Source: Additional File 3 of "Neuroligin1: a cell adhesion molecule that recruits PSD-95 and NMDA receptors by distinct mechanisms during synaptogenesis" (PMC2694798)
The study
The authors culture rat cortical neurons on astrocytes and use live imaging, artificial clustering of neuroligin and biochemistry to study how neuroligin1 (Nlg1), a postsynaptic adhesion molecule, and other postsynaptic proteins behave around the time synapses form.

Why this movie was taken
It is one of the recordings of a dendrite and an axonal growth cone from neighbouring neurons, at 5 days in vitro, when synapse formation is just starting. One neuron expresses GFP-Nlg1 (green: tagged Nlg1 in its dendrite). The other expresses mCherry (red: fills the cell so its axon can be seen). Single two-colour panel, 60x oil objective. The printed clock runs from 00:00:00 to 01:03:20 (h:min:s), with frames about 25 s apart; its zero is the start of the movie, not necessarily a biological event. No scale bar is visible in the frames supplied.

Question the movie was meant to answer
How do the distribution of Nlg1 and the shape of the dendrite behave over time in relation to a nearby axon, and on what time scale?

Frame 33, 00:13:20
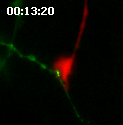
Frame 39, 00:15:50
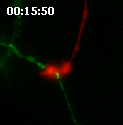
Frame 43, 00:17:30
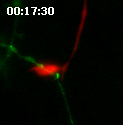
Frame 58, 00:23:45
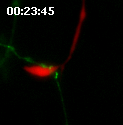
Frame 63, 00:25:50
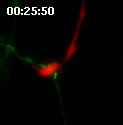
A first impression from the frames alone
Nlg1 gathers at a new shaft site within minutes of growth cone coverage, while the older cluster next to it does not gain. Seen: a punctum strengthens from about 18:20 and is bright by 20:00-21:40. The notes measured about a 70% rise on this stretch and about a 20% fall upstream, with little change in mCherry coverage. The two-part cluster, which had lain in contact longer, shows no comparable gain. Known: Nlg1 binds axonal neurexin and can diffuse in the membrane. Inference: local capture of mobile Nlg1, with the old cluster perhaps already saturated or immobile. Local dendrite thickening is not excluded, and this is one contact.

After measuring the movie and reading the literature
Synapse protein gathers under a touching growth cone
At the one contact filmed, the adhesion protein neuroligin1 gathers in a new spot on a young dendrite about three minutes after a growing axon tip covers it, while an older neighbouring cluster shows no clear gain, which is what the source paper already reports and plots for this very site.

What cannot be tested here comes first: this movie has no volume marker, no FRAP and no binding-dead Nlg1, so it cannot show why Nlg1 gathers. It is also one contact in one movie; the only other movie of the paper has no marked axon contact.

What is seen is clear. The growth cone first lies against an old two-part Nlg1 cluster (about frames 25-42), then from frame 38 spreads over the bare shaft between that cluster and the next swelling. GFP-Nlg1 on the bare stretch climbs to 1.5 times its earlier level by frames 44-46 and 1.8 times by frames 47-54, against 8-10% scatter. A punctum is detected at frame 45, about three minutes after coverage, and is strong by frame 53. None of 138 earlier uncovered windows and none of 120 upstream windows rises as much, though these windows overlap. Subtracting a high share of mCherry leaves about 60%. The uncovered upstream shaft falls by about 22%.

The contrast with the old cluster is weaker than first written. The cone has slid off it for most of the gain: mCherry there is 4-24 at frames 43-60, and Figure 2A shows the same. Its raw signal falls 6-8%, but relative to the bleaching upstream shaft it rises about 20%, and its brightest pixel is often at the display ceiling. While it was covered, it was flat in both measures. So saturation or immobility is possible but not shown. Also against a simple reading, the swelling slides and rises about 20% when tracked, and the site sprouts a filopodium by frames 57-67, so local reshaping may contribute. Total traced GFP is roughly constant, which suits redistribution; a small arriving cluster is not excluded.

The source paper reports this as a main imaging result. Figure 2A is this movie and this stretch, with GFP and mCherry profiles showing the new peak between swelling and old cluster. The text counts fast accumulation in five of nine contacts and slower in two, names the diffuse pool as likely source, allows a missed moving cluster, and says cones touch older stable clusters but settle where new ones appear. Its discussion suggests that immobile clusters are already bound to PSD-95. Later work describes trapping of diffusing Nlg1 at synapses (PMC9083120) and neurexin arriving at contacts within minutes (PMC4049477). Only a time trace of the old cluster is left unprinted, and it is confounded.

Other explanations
1) Arrival of a small pre-made cluster as part or all of the supply (about 30%). For: two small puncta on the stretch at frame 46 and one just upstream at frames 45-49; the authors admit one could be missed between frames. Against: no bright cluster was seen travelling in. Untested at 25 s spacing.
2) Local thickening, sliding of the swelling or a starting filopodium (about 20%, may add to the main explanation). For: off-axis spots at frames 43-44, filopodium from this site by frames 57-67, swelling slides and its fixed window rises 1.56. Against: the gain includes a compact punctum separate from the swelling. No volume marker.
3) mCherry bleed-through or haze as sole cause (below 5%). For: green in the off-dendrite cone exceeds background by 1-6 grey levels. Against: gain survives 2.5% subtraction, although that removes about a quarter of it.
4) Focus or display scaling (below 5%). Against: neighbours fall while the stretch rises.

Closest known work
Nearest: PMC2694798 (opened, source): same site, event, time scale and new-versus-older-cluster contrast; only a time trace of the old cluster is left over. PMC9083120 (opened passages): Nlg1 diffuses in the dendrite and is trapped at synapses, longer than neurexin binding alone explains; DIV 10-14 hippocampal neurons, not first contact. PMC4049477 (opened passages): axonal neurexin-1beta-GFP is recruited within minutes to contacts with Nlg1-expressing HEK cells; the other side of the contact. PMC3049770 (opened passages): Nlg1 increases filopodia number and stable contacts; no time course of Nlg1 gain at a shaft site.

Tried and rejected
Fixed windows overstated the neighbouring swelling's rise; tracked windows reduced it to about 20%. Bleed-through at 0, 1 and 2.5%: gain survives. A brightest-spot search was caught by the swelling and not used. Additional File 4 offered no axon contact. Seven of the eight searches aimed at contact accumulation, trapping and pre-existing clusters; none gave a paper closer than the source. Correction to my first draft: mCherry on the old cluster at frames 43-54 is 4-17, not 8-16, and the claim that the old cluster simply does not gain is narrowed to raw intensity.

